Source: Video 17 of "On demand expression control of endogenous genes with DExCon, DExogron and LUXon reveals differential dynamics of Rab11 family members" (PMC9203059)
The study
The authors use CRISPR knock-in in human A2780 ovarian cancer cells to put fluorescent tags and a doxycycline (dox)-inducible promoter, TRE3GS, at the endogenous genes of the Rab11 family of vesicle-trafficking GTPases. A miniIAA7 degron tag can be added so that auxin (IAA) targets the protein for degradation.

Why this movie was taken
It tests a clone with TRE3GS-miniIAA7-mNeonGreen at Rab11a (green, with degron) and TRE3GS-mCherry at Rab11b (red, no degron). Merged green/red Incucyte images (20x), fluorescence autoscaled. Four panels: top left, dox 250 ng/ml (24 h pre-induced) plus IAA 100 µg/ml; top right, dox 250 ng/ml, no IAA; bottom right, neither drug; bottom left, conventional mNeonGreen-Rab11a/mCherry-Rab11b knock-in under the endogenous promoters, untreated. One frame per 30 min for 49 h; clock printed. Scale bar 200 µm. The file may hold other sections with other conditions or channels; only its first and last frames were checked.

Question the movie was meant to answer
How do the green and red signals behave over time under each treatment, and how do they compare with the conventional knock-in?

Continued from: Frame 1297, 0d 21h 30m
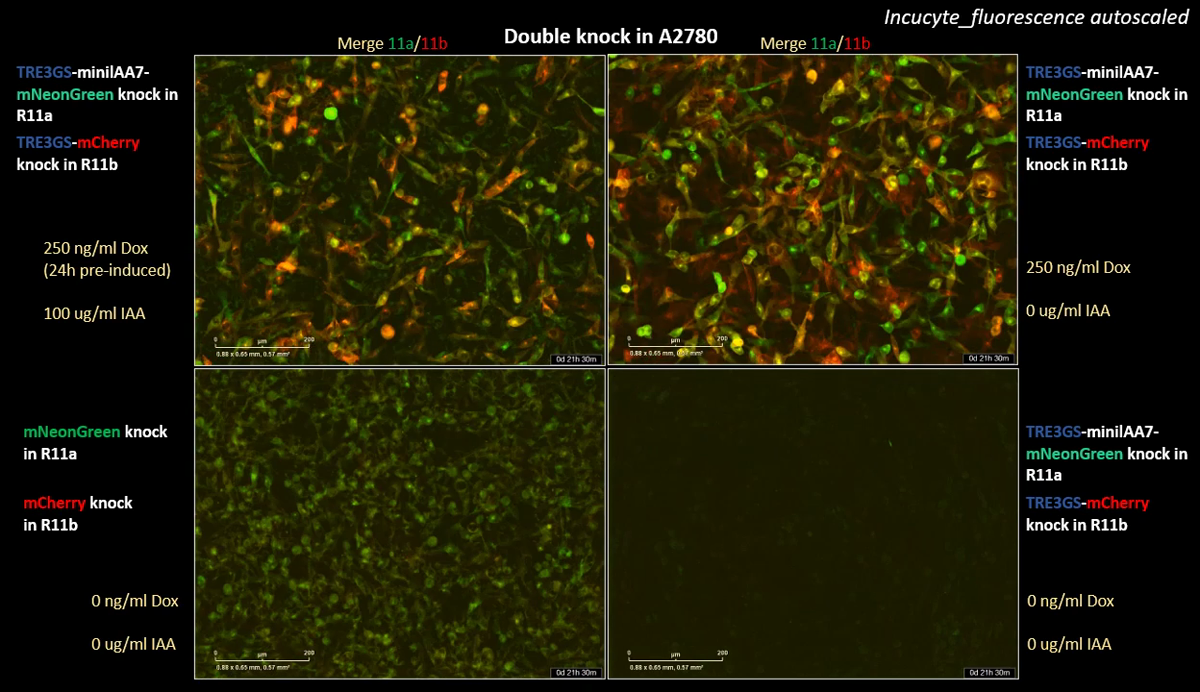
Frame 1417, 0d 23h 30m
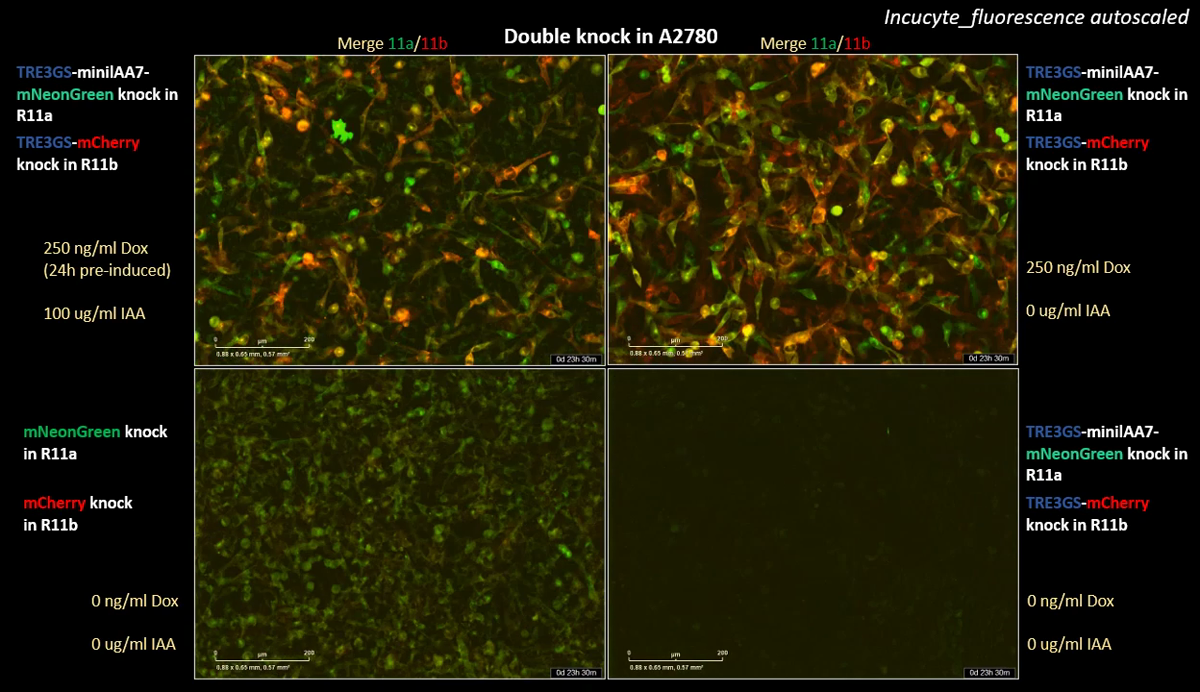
The intensely Rab11a-positive cell under auxin has finally left its rounded state. It stays a smooth ball to about 23 h, then by 23.5 h becomes a larger, knobbly, many-lobed body, still strongly mNeonGreen-positive. Roughly 4 h of rounding followed by abrupt lobing fits either a prolonged mitosis ending in blebbing, respreading daughters, or apoptotic blebbing. Two separate daughters are not resolved, so death is at least as plausible as division; whether the lobes spread or break up should decide. Either way, its Rab11a was not cleared first. Nearby, the thick Rab11b-rich spindle stretches into a longer, thinner cell, so motile shape change continues, and a few other Rab11a-rich cells persist.

In the dox-only cells, the mixture leans somewhat further toward Rab11b and double-positive cells, consistent with mCherry-Rab11b still accumulating, although autoscaling could exaggerate this. Rab11a-rich cells remain, and new round cells appear. Undrugged cells stay dark and conventional knock-in cells remain broadly steady.

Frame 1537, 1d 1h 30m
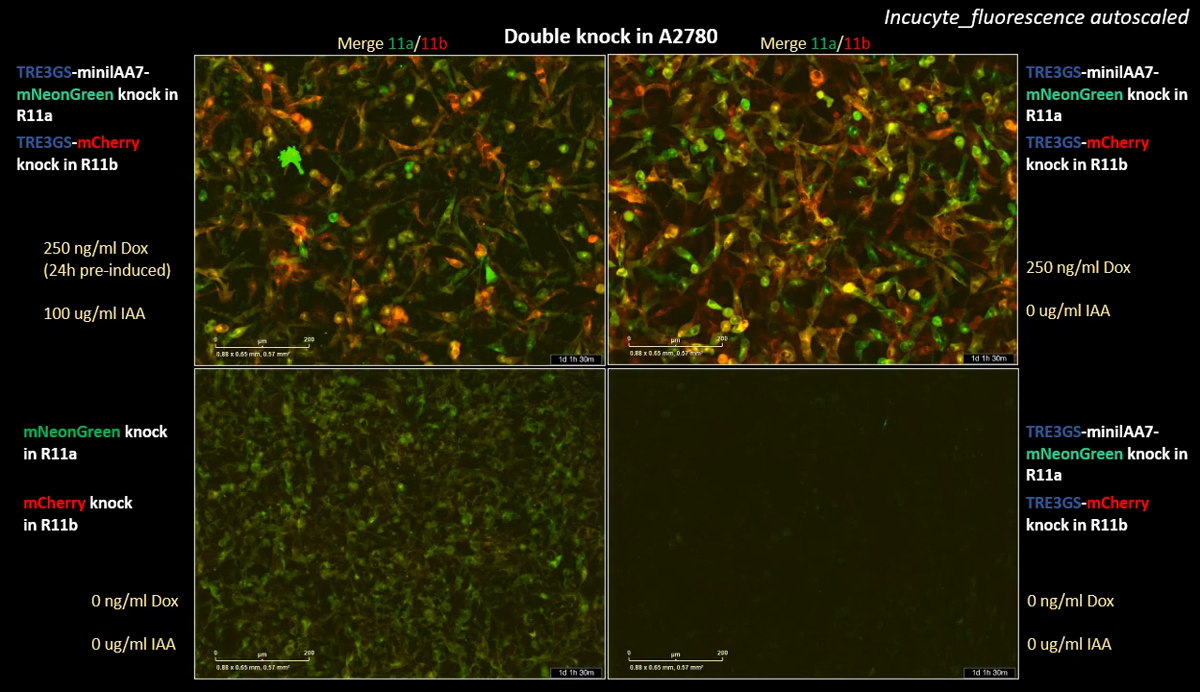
The intensely Rab11a-positive cell under auxin is alive. Its lobes at 23.5 h do not break up: they give way to an elongated body at 24 h and a branched form by 24.5 h. The cell then shifts about 100 µm, mostly after 24.5 h, and ends broad with many short protrusions. This corrects the previous note, which rated death as at least as likely; the lobes were probably respreading protrusions. No separate daughters appear, so it may have left mitosis without dividing, or simply rounded and re-adhered; overlapping daughters can't be excluded. Its mNeonGreen-Rab11a stays intense, so escape from degradation lasts through rounding and renewed migration.

Among the dox-only cells, one round, double-positive cell becomes an adjacent pair by 24 h, and the pair flattens by 24.5 h, a much quicker and clearer division. New round cells, several Rab11a-rich, suggest continued cycling, but the paralogue balance only fluctuates. Undrugged cells remain dark and conventional knock-in expression is steady.

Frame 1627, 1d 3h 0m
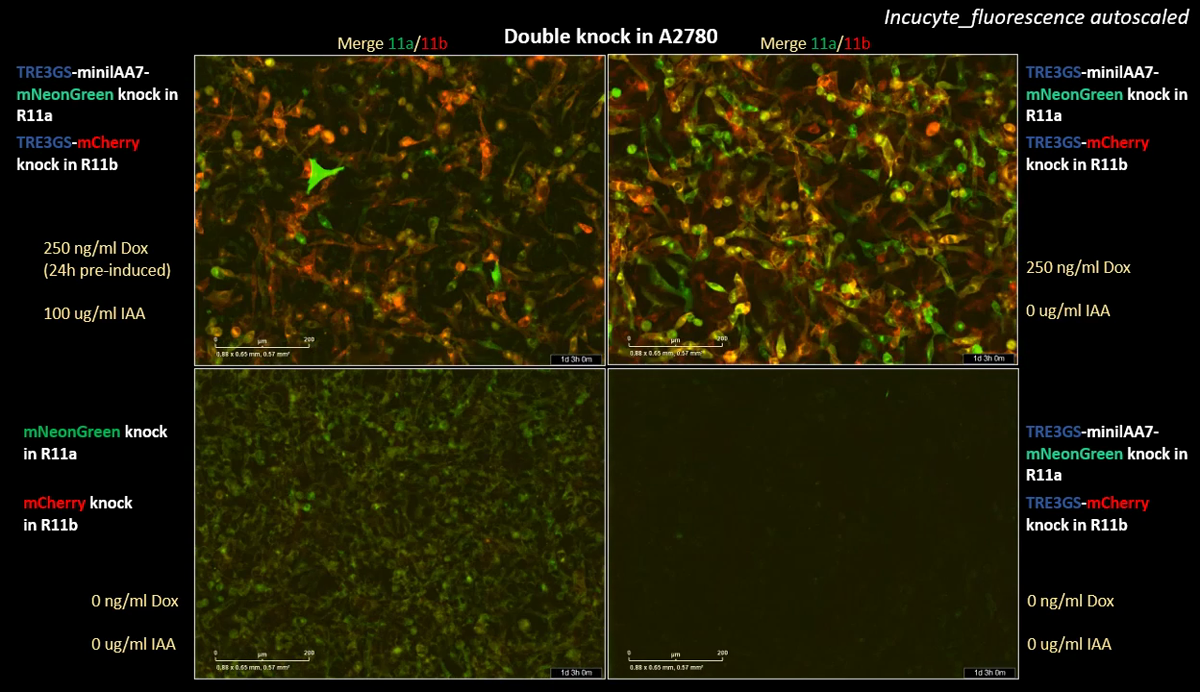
The intensely Rab11a-positive cell under auxin has finished respreading and is migrating as a single polarised cell. Its many short protrusions are drawn in by 1d 2h, leaving a narrower body. A few larger arms extend by 2h 30m and resolve into a smooth triangular form with three pointed ends by 3h, while the cell shifts roughly 70 µm. This probably reflects competing protrusions settling into a few stable, adhesive ones. No daughter separates, which makes overlapping daughters less likely and favours rounding without division. Its Rab11a remains abundant, as in a second bright cell farther off.

Most other auxin-treated cells look weaker in Rab11a and more Rab11b-dominated by 3h. That fits selective degradation, but the change comes within an hour, while the bright cell spreads, and the empty background dims with it, so display rescaling is likelier than sudden clearance.

Dox-only cells look somewhat richer in double-positive cells, consistent with continued Rab11b accumulation, with Rab11a-rich cells still present. Undrugged and conventional knock-in cells are unchanged.

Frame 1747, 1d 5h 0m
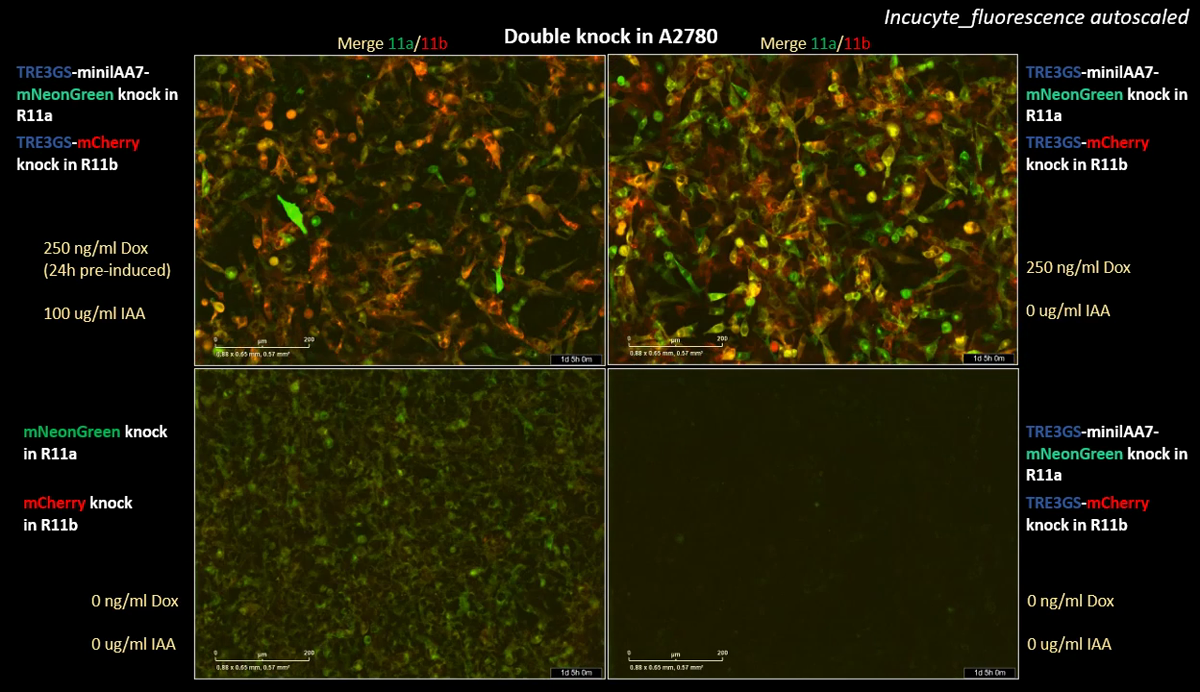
The intensely Rab11a-positive cell under auxin is still migrating, but its polarity is not fixed. Its triangular form at 1d 3h collapses into a spindle by 3h 30m to 4h. By 4h 30m the cell is compact, with stubby protrusions, and by 5h it is a spindle again on a clearly different axis, about 100 µm from its starting point. It probably withdrew its old adhesions and built a new front, so the three-pointed form I described as settled was only transient. It remains one cell and intensely mNeonGreen-positive. The second bright cell narrows into a spindle and also keeps its Rab11a.

Other auxin-treated cells again include weakly Rab11a-positive ones beside Rab11b-rich neighbours. This reversal supports display rescaling, rather than sudden clearance, as the cause of the Rab11b-dominated look at 3h.

Dox-only cells keep their mixed expression, and bright round double-positive cells suggest continued cycling. Undrugged cells stay essentially dark and conventional knock-in expression is steady.

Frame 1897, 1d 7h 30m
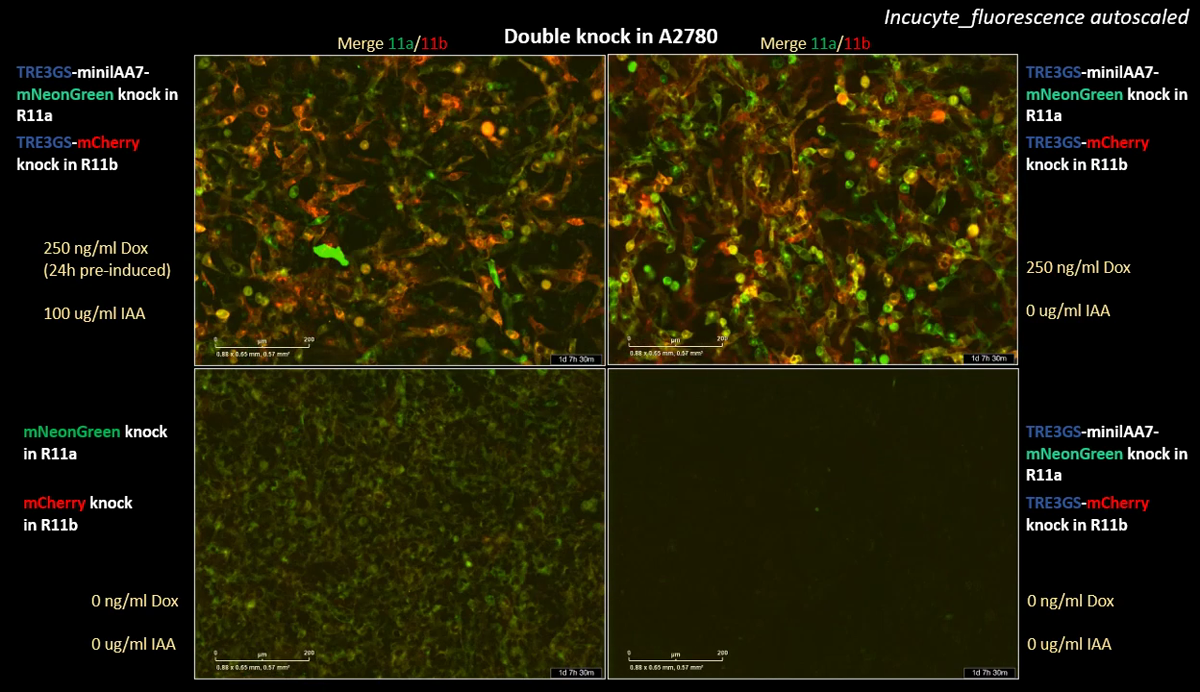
The intensely Rab11a-positive cell under auxin has turned its unstable polarity into directed movement. Its spindle shortens by 1d 5h 30m, then puts out several short protrusions at its advancing end by 6h to 6h 30m. Most of these are withdrawn by 7h 30m, leaving one narrow, blunt leading lobe ahead of a broad rear body, and the cell ends about 120 µm away after a fairly consistent course. Probably one protrusion has won out and now carries the adhesions that pull the cell. It remains a single cell with abundant mNeonGreen-Rab11a. The second Rab11a-rich cell looks dimmer from about 6h and becomes thin and drawn out; spreading or rescaling could explain this as well as degradation.

A branched Rab11b-rich neighbour farther away rounds into a large smooth ball between 6h 30m and 7h, and is still undivided at 7h 30m. This is probably mitotic entry, and shows that rounding under auxin isn't confined to Rab11a-retaining cells.

Dox-only cells keep mixed expression and many round cells, with no clear net shift. Undrugged cells stay dark and conventional knock-in cells stay steady.

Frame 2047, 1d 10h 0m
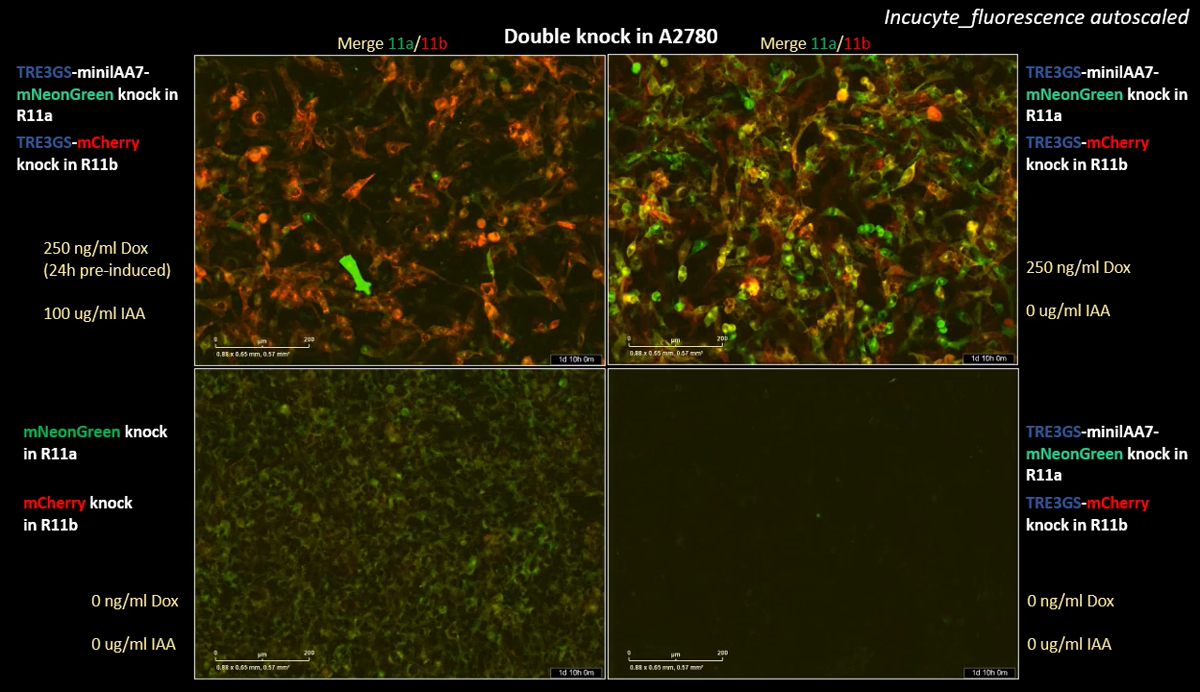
The large Rab11b-rich cell under auxin leaves its rounded state apparently without dividing. The smooth ball of 1d 7h 30m becomes about three rounded lobes at 8h, which are back in one body by 8h 30m. That body shows several round dark holes excluding Rab11b, where one large one was seen before rounding, and flattens into a multi-lobed patch by 10h. The holes are probably nuclei, so this looks like a multipolar mitosis whose cytokinesis failed, leaving a multinucleated cell; overlapping daughters are not excluded. Rab11a loss raises multinucleation in HeLa cells (PMC13369889), but one cell cannot show that cause here. A pair of round Rab11b-rich cells at 9h hints at ordinary division.

The intensely Rab11a-positive cell turns again: it bends by 8h, is briefly triangular at 8h 30m, then elongates along a steeper axis. By 10h it has a broad, short-pointed leading end and has moved about 70 µm with its mNeonGreen-Rab11a still abundant. The second Rab11a-rich cell is dimmer by 10h.

Most auxin-treated cells now look Rab11b-dominated, but the drop comes largely in the last half hour, and the background dims with it. As the bright cell spreads, its neighbours again look dimmer, so the display range probably explains much of this. Dox-only cells stay mixed; undrugged and conventional knock-in cells change little.

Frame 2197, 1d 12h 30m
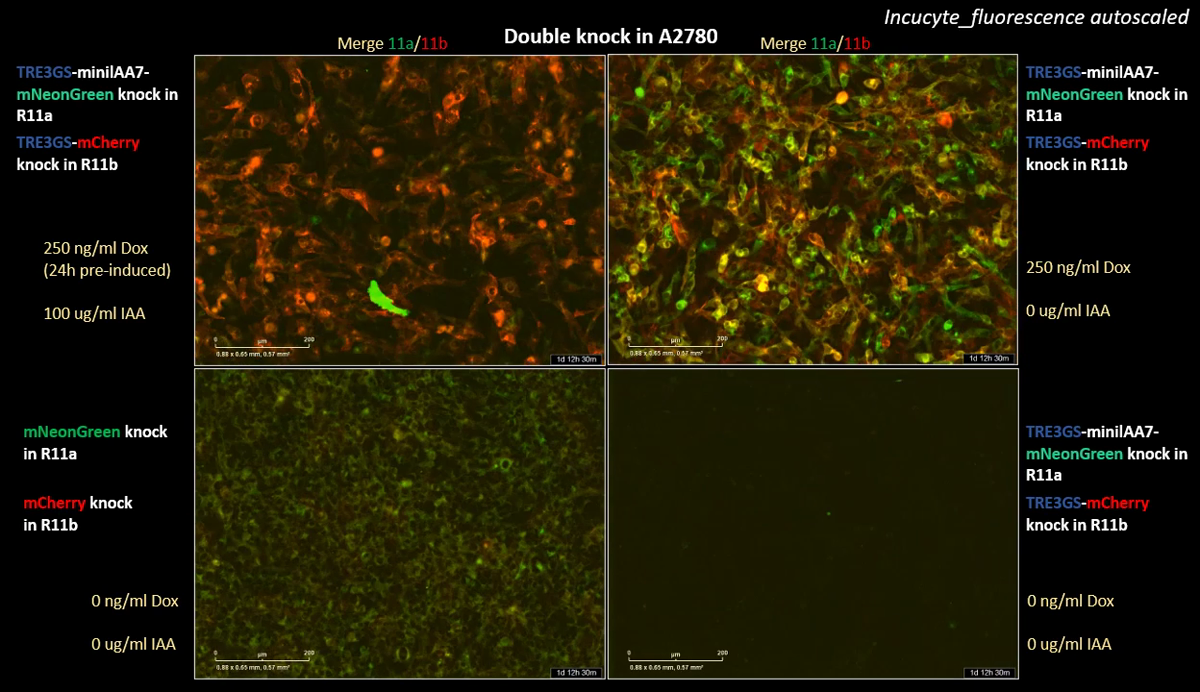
The auxin-treated population still looks Rab11b-dominated. Across the 2.5 h to 1d 12h 30m most cells keep clear mCherry-Rab11b with little mNeonGreen-Rab11a, and the second Rab11a-rich cell is no longer distinguishable, having faded, spread or moved away. Persistence alone proves little, because the intensely Rab11a-positive cell stays large and saturated and keeps the display of weaker Rab11a compressed.

The dox-only well is the better test. Its mNeonGreen background sits at a similar level, so its display is probably about as compressed, yet about 50 strongly Rab11a-dominated cells stand out there against one or two under auxin. Rab11a loss is therefore not a general effect of prolonged induction, and selective degradation under auxin is the likelier cause.

The bright cell keeps abundant Rab11a and keeps migrating as a single cell. It stays elongated to about 11h 30m, then bends by 12h and lies along a much shallower axis by 12h 30m, roughly 80 µm from its start. It is probably switching its dominant front again.

Dox-only cells form a dense mixture with many double-positive cells. Undrugged cells stay dark, and conventional knock-in expression stays steady.

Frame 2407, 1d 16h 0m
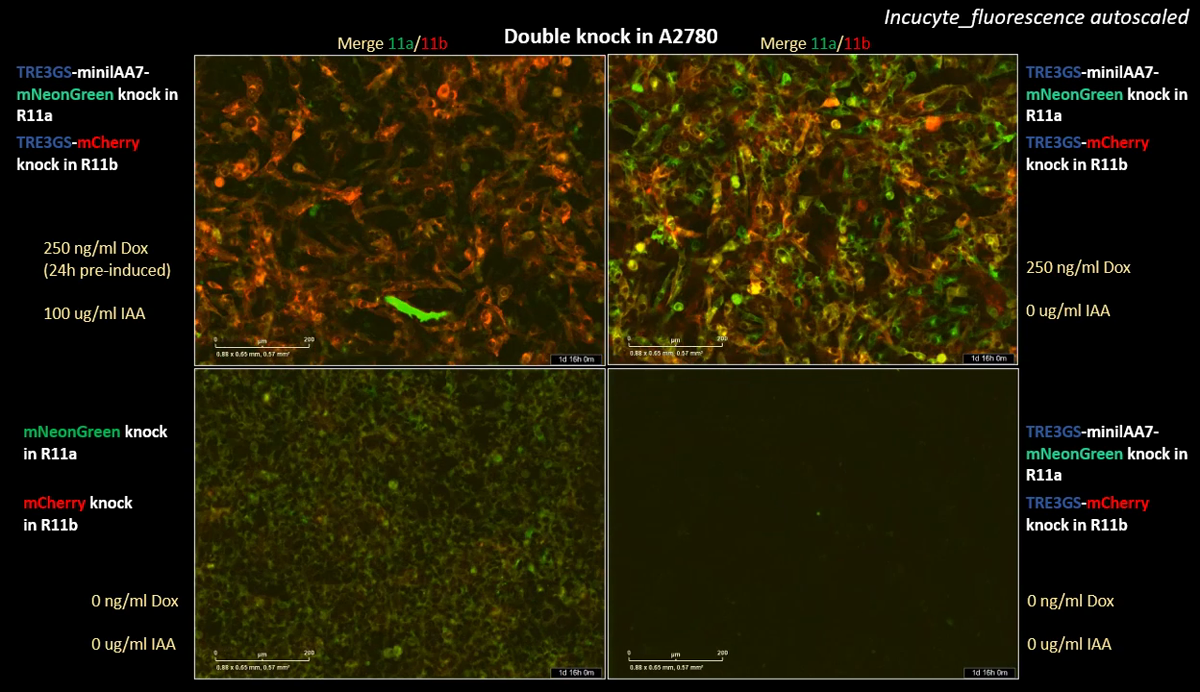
The auxin-treated cell that escapes degradation now shows the steps of mesenchymal-type crawling. Its advancing end pushes forward first, stretching the cell from about 100 to 145 µm between 1d 12h 30m and 14h while its rear barely moves. The rear is then drawn up as the front stalls. The front, briefly forked at 15h, advances again by 16h, leaving the cell about 70 µm along a fairly consistent course. This probably reflects new adhesions gripping before old ones release. Its polarity holds better than the frequent turns seen earlier, and mNeonGreen-Rab11a stays abundant.

Its neighbours remain Rab11b-dominated for another 3.5 h, and mCherry-Rab11b keeps rising as cells cover more of the field. Their weak Rab11a edges up slightly rather than falling further, so the low level is being held, not deepened; the saturated bright cell still compresses the display and may hide more. Some weakly mixed cells and one small, round Rab11a-positive cell show that clearance is incomplete.

Dox-only cells keep both paralogues prominent, with no clear net shift. Undrugged cells stay essentially dark, and conventional knock-in expression stays steady.

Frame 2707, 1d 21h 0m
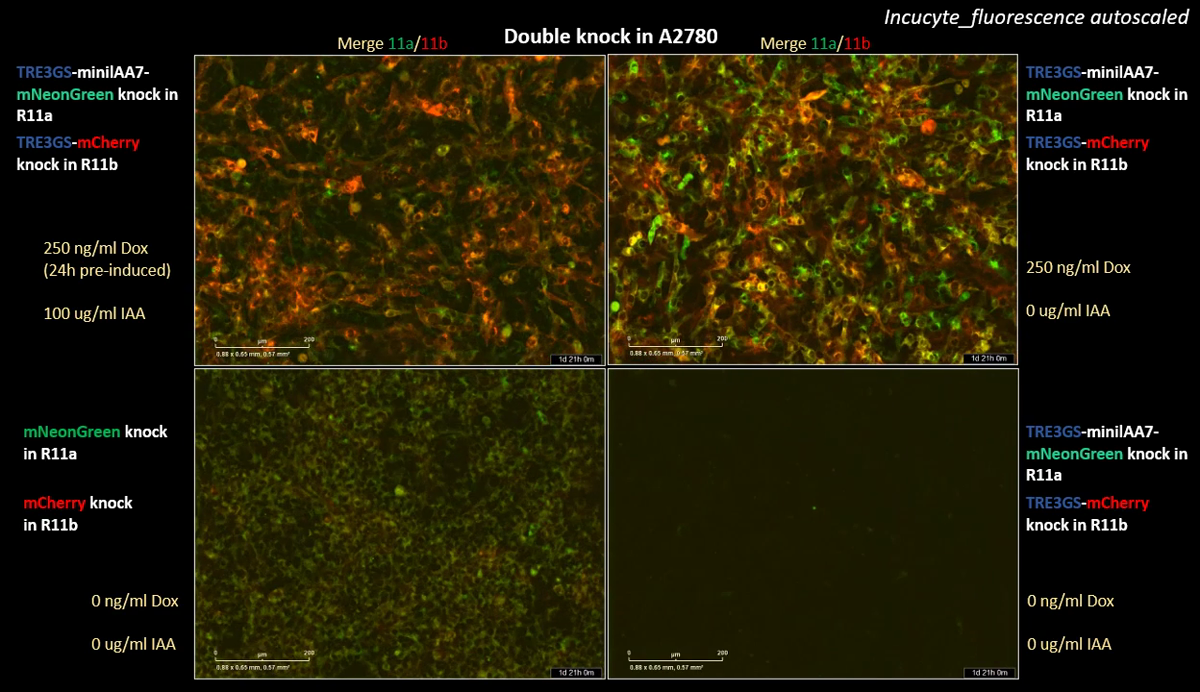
The intensely Rab11a-positive cell under auxin finally loses its signal, gradually. It is still bright at 1d 17h 30m, shortens and dims by 19h, and by 20h is a faint, stretched form with under a quarter of its earlier displayed mNeonGreen. By 21h only a dim streak remains, roughly 35 µm farther along. Its neighbours do not dim, so this is not rescaling. A cell that fades over about 3 h while still elongated and moving has probably not burst; it may at last be degrading its Rab11a, or thinning and crawling out of focus among its neighbours. The movie cannot separate these, and slow leakage from a dying cell is also possible.

More weakly Rab11a-positive neighbours become visible between 16h and 18h, before the fade is obvious, as the background also brightens. The bright cell was probably already declining while saturated, releasing the display. Rab11b still dominates most neighbours, supporting selective but incomplete depletion.

Dox-only cells keep both paralogues and keep dividing: two Rab11a-rich cells that are round at 20h–20h 30m are each pinched into two lobes by 21h. One large, compact Rab11b-rich cell, about 30 µm across, stays undivided for all 5 h, too long for typical mitosis. Undrugged and conventional knock-in cells are unchanged.

